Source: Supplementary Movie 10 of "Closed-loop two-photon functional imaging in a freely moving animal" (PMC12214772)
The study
The authors built a two-photon microscope that follows one reference neuron in real time while a second beam images the surrounding volume, to record neurons in freely crawling Drosophila larvae.

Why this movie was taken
It is a control for recordings from MDN, brain command neurons whose artificial activation evokes backward crawling. MDN carries GFP (green, not calcium-sensitive) and mCherry (red, stable) instead of a calcium indicator. Top left: infrared view of the larva, with stage motion added back; pink dots, approximate tracked location; a white square on the body is a laser artefact; scale bar 1 mm. Bottom left: trace, apparently the green/red ratio of the tracked cell bodies (bars 1x, 5 s), shaded green for forward and red for backward crawling. Right: maximum-intensity projections from three directions, GFP above (0-5 MHz), mCherry below (0-0.5 MHz), not registered; scale bar 50 µm. The dotted ellipse probably marks the tracked cell bodies. The 150 × 150 × 50 µm volume also includes processes and autofluorescent tissue. Clock: 1550 to 2022 s.

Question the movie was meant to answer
How do the green and red signals from the tracked cell bodies and their surroundings behave as the larva moves and changes crawling direction?

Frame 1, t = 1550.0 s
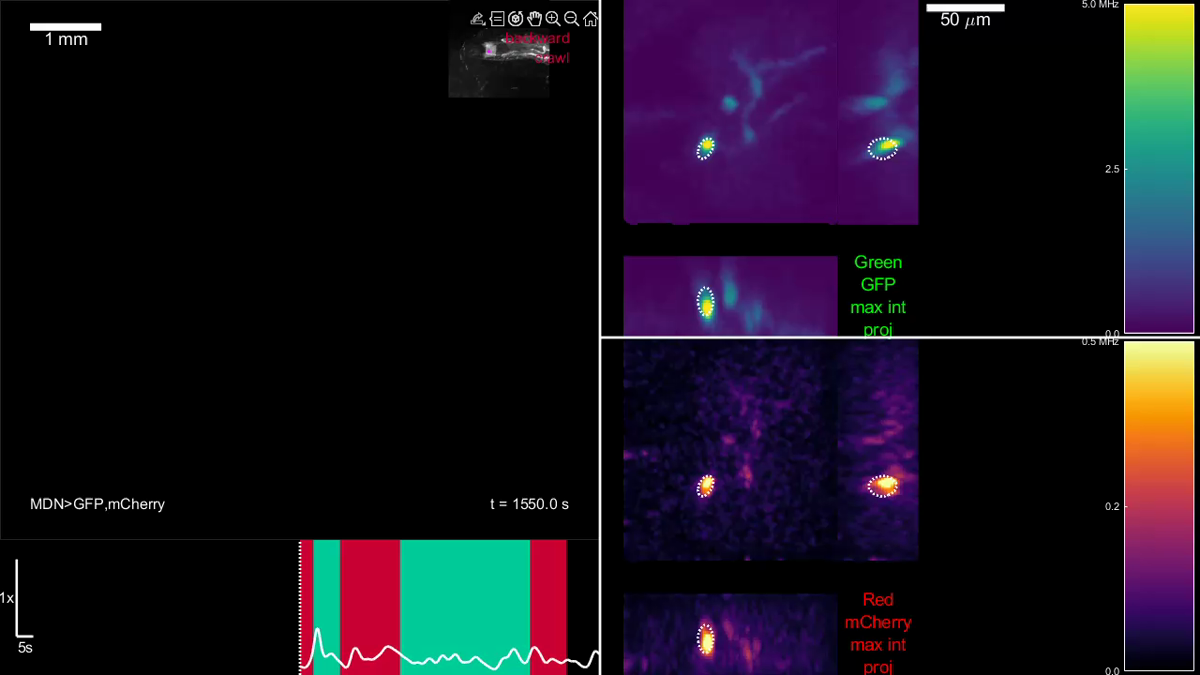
The larva is crawling backward as the record begins. Its MDN neurons sit in the brain and send descending axons to the nerve cord. Other work shows that larval MDN recruits nerve-cord circuits that halt forward peristalsis and promote backward waves, in which segments contract from head to tail. Here MDN makes two inert proteins. GFP does not sense calcium and mCherry is a stable reference, so firing should leave both essentially unchanged. Whatever rises and falls with crawling must then come mainly from the brain being pushed, rotated or deformed as the body wall contracts, or from tissue shifting in the light path.

The circled cell body, possibly more than one soma merged, is bright in both channels because the soma holds the most fluorescent protein. GFP also shows a dimmer rounded body nearby, perhaps another soma, and branched strands that are probably neurites, though autofluorescent tissue could contribute. These are faint and grainy in mCherry, whose photon rate is about tenfold lower, so red noise will weigh on the ratio.

The ratio starts low. The trace already drawn ahead shows a brief peak soon after the first switch to forward crawling, then smaller ripples in both directions, a first hint of fluctuation without a calcium sensor.

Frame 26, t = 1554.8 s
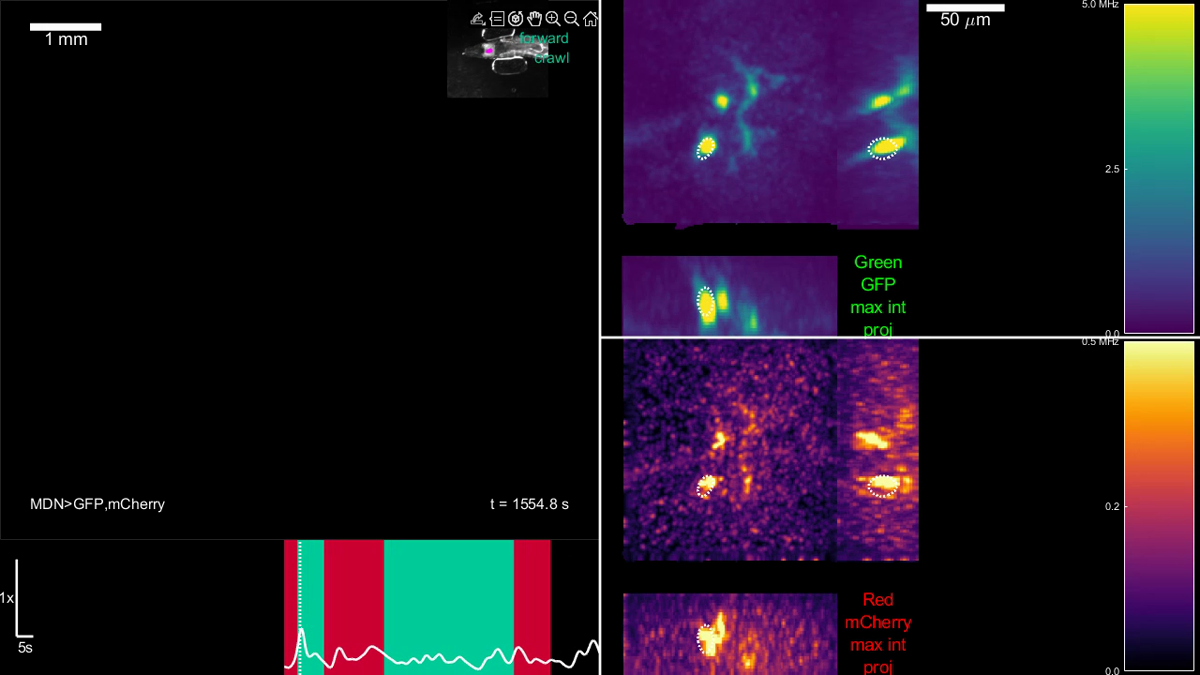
The larva switches from backward to forward crawling at about 1554 s, and MDN's green/red ratio is now almost at its peak even though neither protein reports calcium. The climb began about 2 s before the switch, while the larva hardly moved. In a calcium recording, it could pass for firing that precedes the change of direction; here it cannot.

The brain probably rotates or tilts as the body wall prepares to reverse. The neighbouring rounded body swings about 10° around the tracked soma at an almost constant distance of about 31 µm, and the neurite-like strands change shape. That neighbour changed little at first, then brightened abruptly in both GFP and mCherry at the reversal, too fast for new protein. More likely it came into a better-lit or less scattering position. Its compact signal in both channels strengthens the case for a second MDN soma, though autofluorescence is not excluded.

In the tracked soma, mCherry becomes patchy within the ellipse at 1554.0 s, then sits partly outside it while GFP brightens. Together with grain and background rising across the whole volume in both channels, imperfect overlap or uneven light loss could inflate the ratio.

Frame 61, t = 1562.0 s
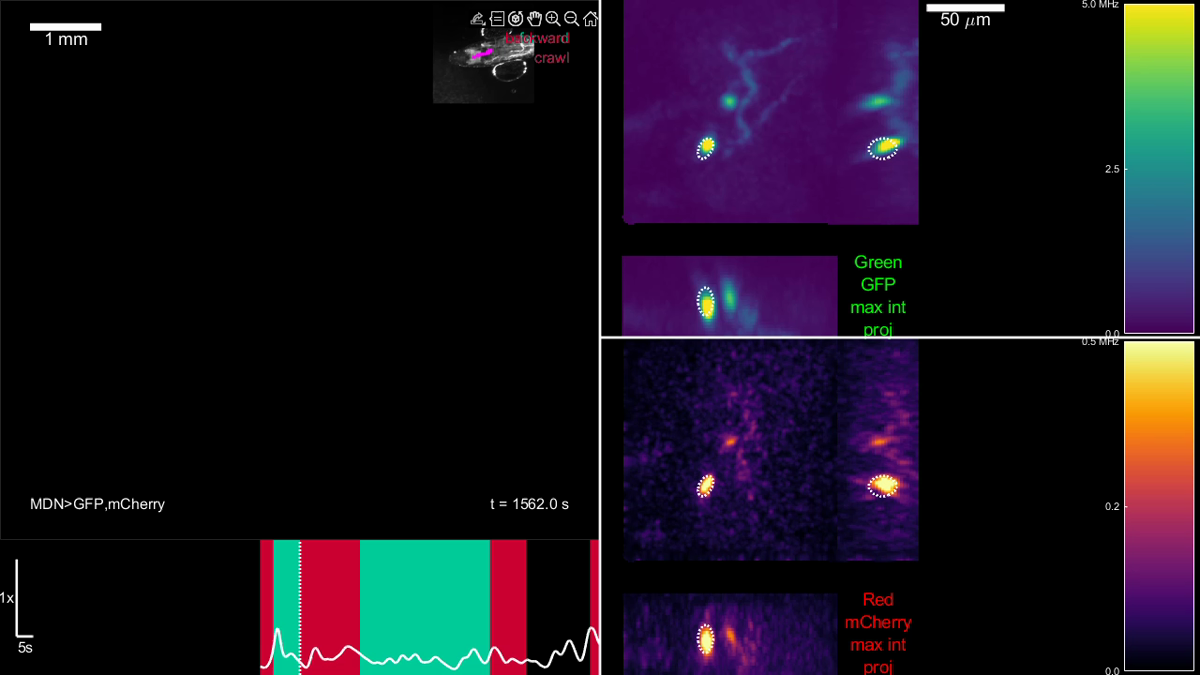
MDN's green/red ratio falls back toward its floor during forward crawling and is still falling as the larva switches to backward crawling at about 1562 s. The first reversal rode on a steep rise and this one on a decline, so a change of direction does not set the ratio at the moment it happens. The brain's mechanical and optical state probably matters more.

The brain seems to settle back into its earlier pose. The neighbouring body, which had swung further around the tracked soma by about 1556 s, returns by some 15° at a nearly constant distance, and the neurite-like strands spread into longer, thinner branches. That body dims in both channels, brightens briefly around 1557 s, then dims again, as expected of a stable label being moved or lit differently.

The tracked soma stays bright in GFP, while its mCherry becomes compact and refills the ellipse, which fits the falling ratio. Background also fades across the whole volume in both channels, so the neighbour's earlier brightening was probably partly a volume-wide change in signal or its scaling, rather than only a local gain in light.

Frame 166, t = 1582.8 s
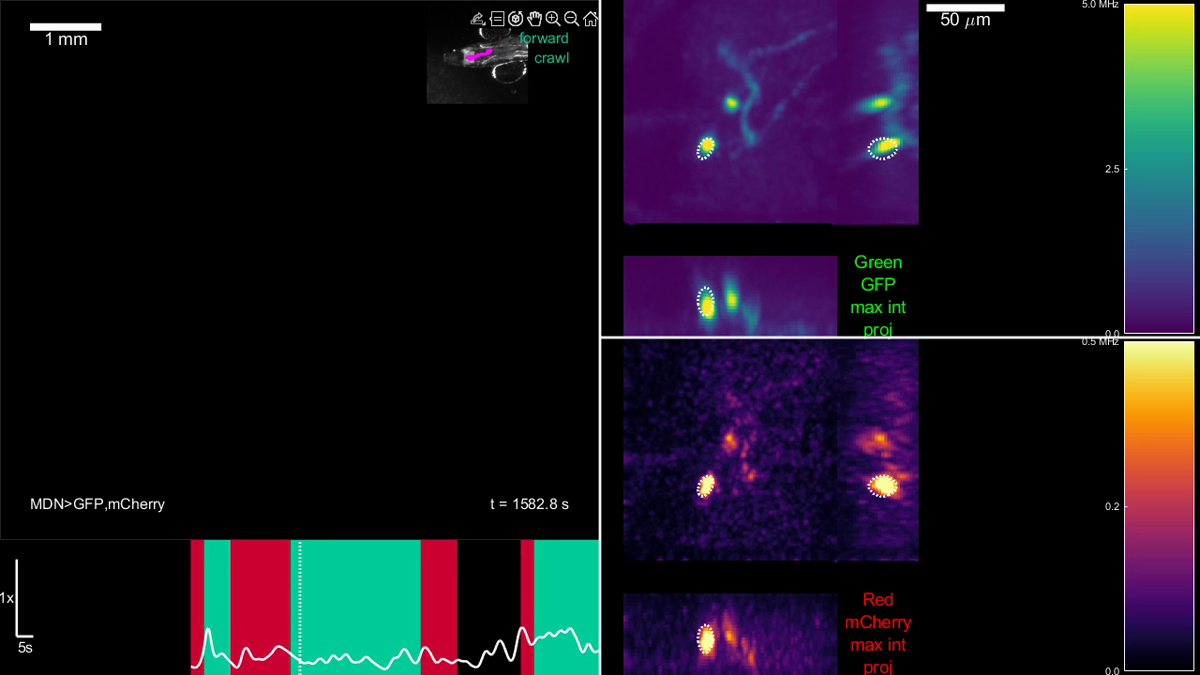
MDN's green/red ratio makes two modest crests during a bout scored as backward, one near 1566 s and a broader one near 1576 s, each about half the height of the first peak. The first comes only about 4 s after the switch to backward crawling. The ratio is already falling when the larva switches to forward crawling at about 1580 s, the same kind of reversal that accompanied the first peak. In a calcium recording, either crest could pass for backward-related firing; here they show how large a non-neural change can be.

The larva itself hardly moves during the bout. A backward slip of about 0.06 mm near 1573-1574 s, just before the broader crest, is its clearest step.

The tracked soma stays in its ellipse in both channels, so the microscope is holding it through both directions. Around it, the brain probably flexes: the neurite-like strands bend and change spacing, and the neighbouring body swings by some 5-10° near each crest while keeping its distance. That body fluctuates and ends brighter in GFP and mCherry, consistent with changing light access rather than new protein. Stretches of the branched strands intermittently appear in mCherry too, which favours MDN neurites, though autofluorescence remains possible.

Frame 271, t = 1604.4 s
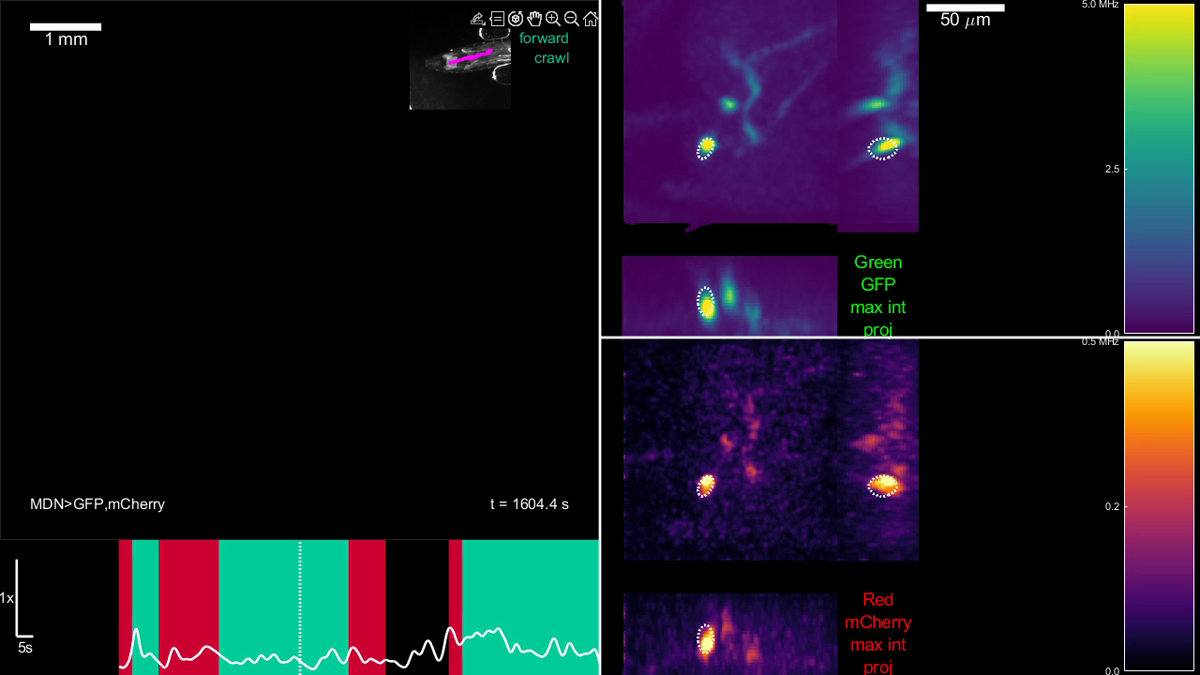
The larva crawls forward through the whole interval, and MDN's green/red ratio stays low, with small ripples and a slight hump just before 1604 s that come with no change of direction. These ripples must be non-neural, perhaps from individual peristaltic strides nudging the brain or from photon noise; the infrared view does not resolve strides well enough to tell.

Late in the interval, the tracked soma's mCherry dims and becomes less uniform within its ellipse, while its GFP still saturates the display but covers a slightly smaller core. The neighbouring body also dims in both channels. Yet the ratio ends near where it began, so both colours probably lost light together and the ratio cancelled most of it. A gradual change in depth or scattering could do this; bleaching may contribute.

The brain seems to hold a steadier pose, as the neurite-like strands keep nearly the same shape. mCherry patches recur along the same strand, strengthening the case that it is MDN neurite.

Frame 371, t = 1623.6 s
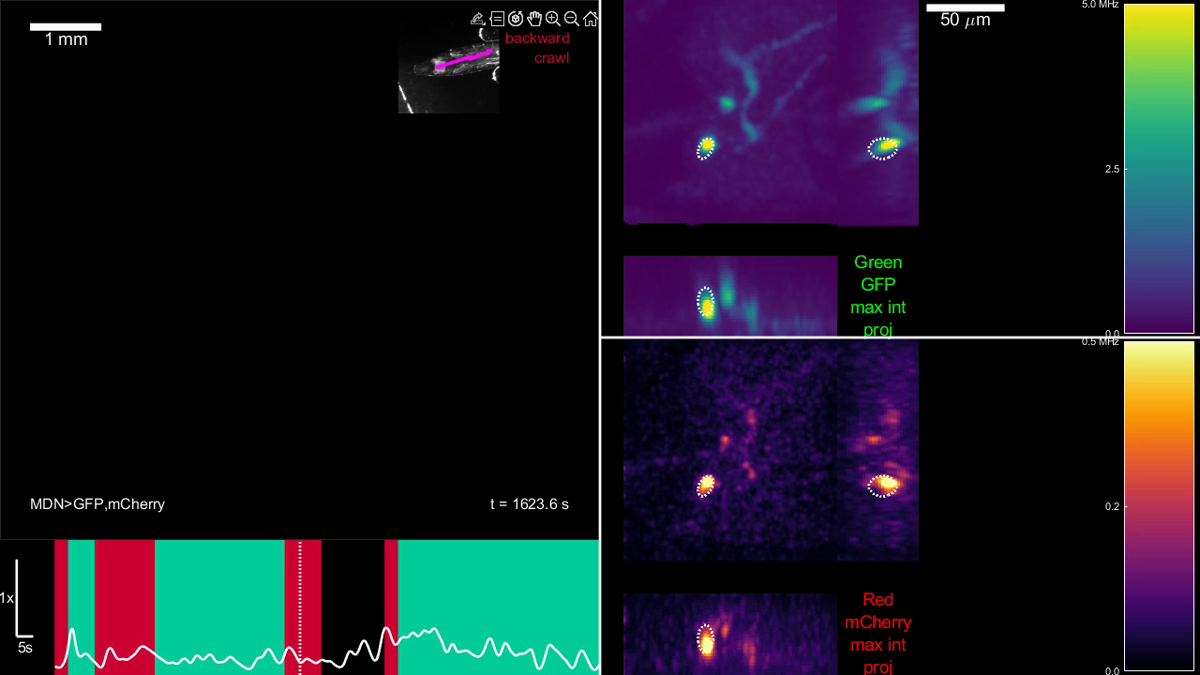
The larva crawls forward until about 1619 s, then reverses. MDN's green/red ratio makes two nearly equal crests here: one near 1614 s, in mid-forward crawling and 5 s before the reversal, and one near 1620 s, about 1 s after it. It falls as the backward bout continues. In a calcium recording, the second could pass for a brief MDN burst that starts the retreat; with inert proteins it cannot be, and the forward crest shows that crests of this size do not need a reversal. The second does coincide with a jerk, because the tracked brain moves forward about 0.07 mm at 1617-1619 s and back again by 1621 s.

The brain probably changes pose after the turn. The neighbouring body swings by about 5° around 1620-1621 s and returns, and between 1620.4 and 1623.6 s it dims in GFP, the strands look more sinuous and extended, and background fades in mCherry.

The tracked soma remains in its ellipse, with mCherry bright and compact again around the turn. That recovery argues against bleaching as the main cause of its earlier dimming, and favours reversible changes in depth, scattering or overlap.

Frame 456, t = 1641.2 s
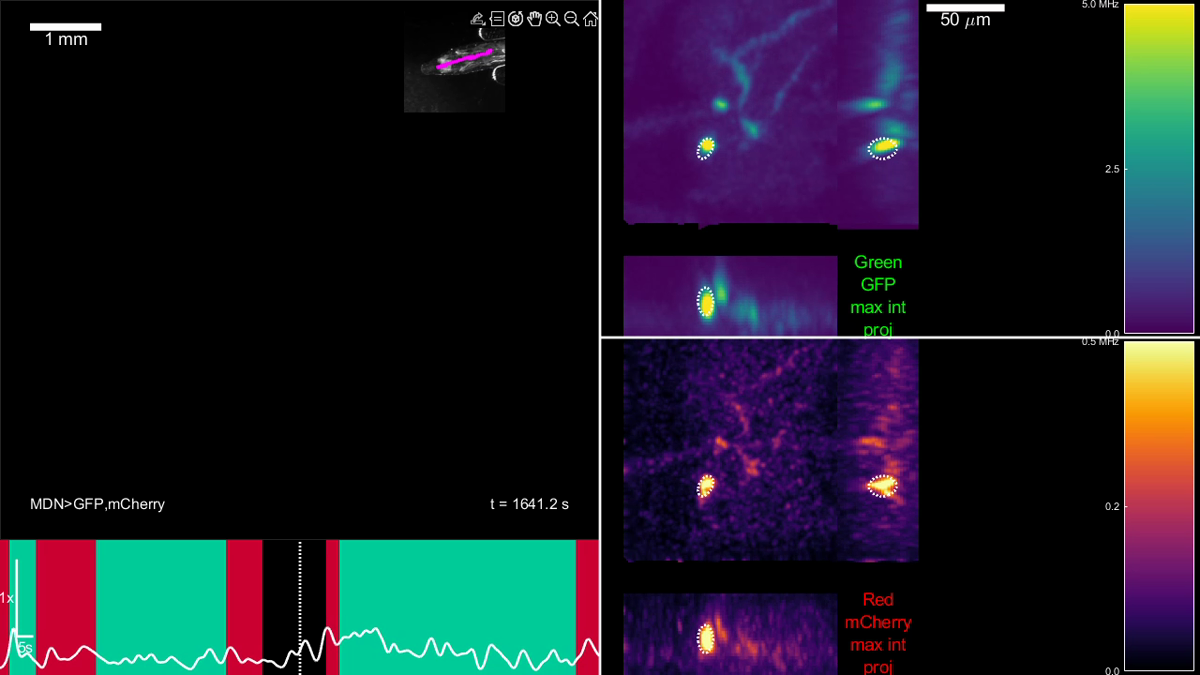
The larva ends its backward bout at about 1630 s and enters a stretch scored as neither forward nor backward. It stays nearly in place except for one small backward step of about 0.08 mm near 1637 s. MDN's green/red ratio is low until about 1636 s, rises to a small crest just after that step, and is climbing again toward a larger one at 1641 s. Sustained crawling is therefore not needed for the ratio to change. The step could shift the brain, while the second rise has no clear step of its own, so small head movements, muscle tension or red photon noise may contribute.

The brain seems to take up a slightly new pose. The neighbouring body has swung by several degrees around the tracked soma, at nearly the same distance, and ends brighter in GFP, while the neurite-like strands rearrange into a brighter node at their near end. mCherry also strengthens along these strands, but background rises across the volume in both channels, so part of this is volume-wide. The tracked soma keeps its place in depth to within about a micrometre, so tracking is not what changes.

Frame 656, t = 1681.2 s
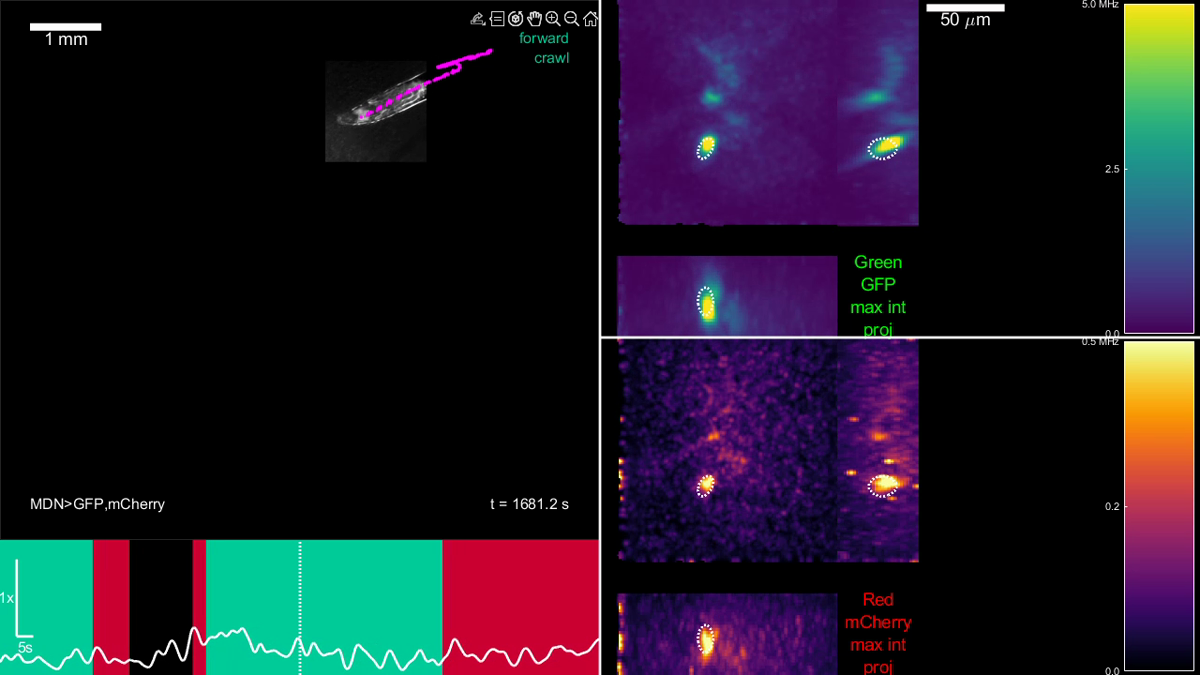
The larva shuffles back by about 0.15 mm from about 1647 s, although it is scored as backward only at 1649-1653 s. It bends its front end to a new heading and then crawls forward for about 1.4 mm. A thin curved edge appears at its head by about 1646 s, before it pulls back, so the edge could have prompted the retreat, although contact is not resolved. MDN's green/red ratio climbs steeply from 1646 s and peaks at 1649 s, slightly higher than the first peak. It falls through the scored backward bout, then rises again and stays high for some 12 s of forward crawling, until about 1665 s. Later ripples include a crest near 1680 s. In a calcium recording, the first rise could pass for a command burst that leads a retreat; neither peak nor plateau can be that here.

The brain turns with the bending head. The neighbouring body swings from about 76° to 106° around the tracked soma between 1648 and 1650 s at a constant distance, then partly returns, so a yaw of the brain accompanies the peak.

By 1681 s, the strands fade and blur and the neighbouring body dims, in GFP and mCherry alike, which favours optical loss or motion blur. Isolated mCherry spots at the volume edge lack GFP partners and are probably noise.

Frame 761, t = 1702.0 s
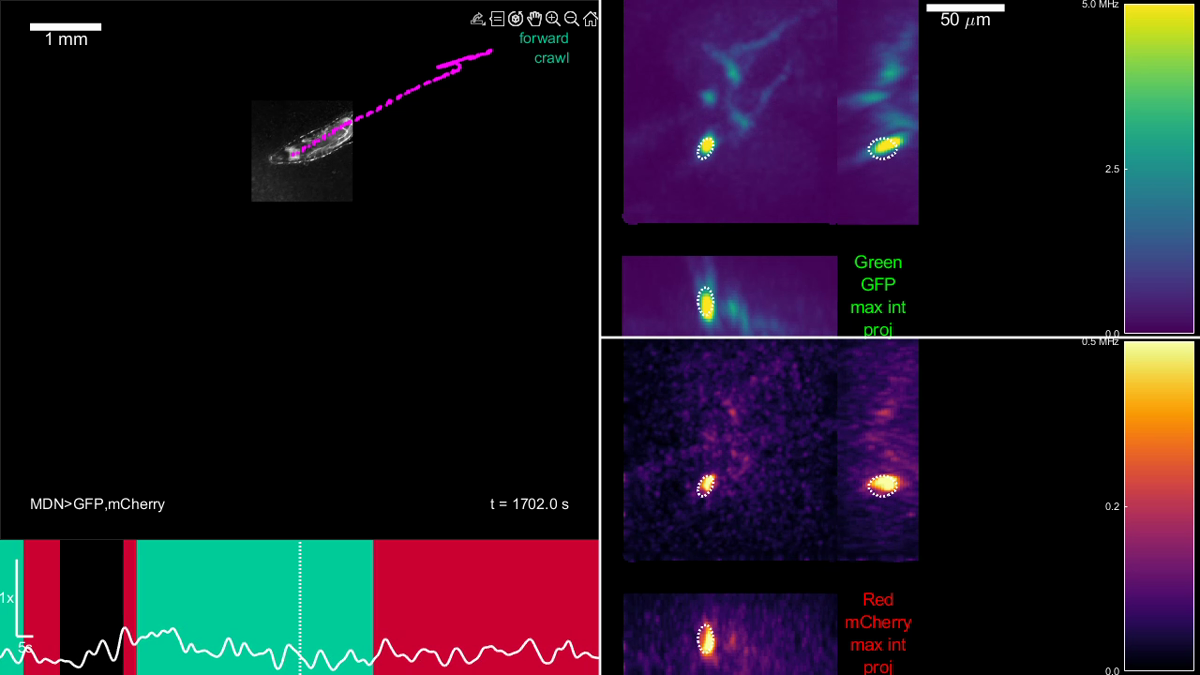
The larva keeps crawling forward for about another 1.2 mm, and MDN's green/red ratio swings by up to about 0.3 of the 1x bar, dropping to a trough near 1695 s and rebounding within 3-4 s. As neither protein reports calcium, steady locomotion alone is enough to produce this much apparent activity.

The brain probably rocks or deforms repeatedly as the larva advances. MDN's neurite-like strands, blurred at 1681 s, reappear within about 3 s, fade again around 1692-1695 s as the ratio drops, then become sharp and branched by 1702 s. That reversibility, with no change of direction, makes the blurring a passing pose or motion blur rather than a lasting tilt. The strands sharpen while background falls in both channels, so simple display scaling does not explain it.

The tracked soma stays bright and largely within its ellipse, although it still sits off-centre in depth in GFP. The neighbouring body becomes compact again in GFP yet nearly vanishes in mCherry, showing how unevenly the two colours can change in dim structures. The mCherry edge spots have gone, consistent with noise.

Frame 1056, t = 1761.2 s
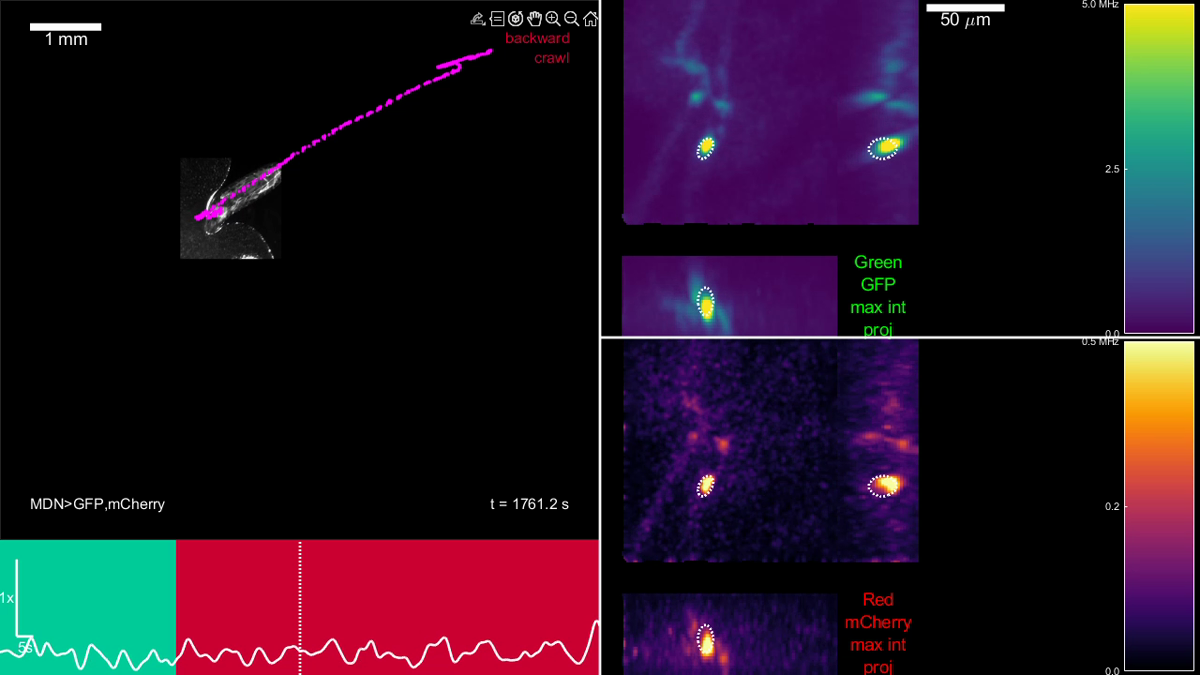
The larva crawls forward for about 1.5 mm at roughly 70 µm/s, then reverses at about 1724 s. Its retreat is far slower because it comes as separate backward steps of about 0.1 mm, near 1737, 1747 and 1757 s, with pauses and slight forward creep between them. These are probably single backward waves. MDN's green/red ratio is lowest near the switch, crests about 3 s after it by a third of the 1x bar, and then crests again 2-3 s after each step. A calcium-free ratio can therefore look locked to backward waves, probably because each wave jolts the brain.

Curved bright edges peel away from the larva's flanks only after it has stopped, so they are more likely a fluid boundary that its body shapes than the trigger of the retreat.

The brain probably rotates with the head, which bends around 1738-1742 s as the neighbouring body swings by about 25° around the tracked soma. Long straight strands then run past the soma, along the body axis. They are dim in GFP but easily seen in mCherry, unlike MDN's branched neurites, so they are probably autofluorescent tissue. The compact bodies near the soma remain better MDN candidates. The tracked soma stays bright.

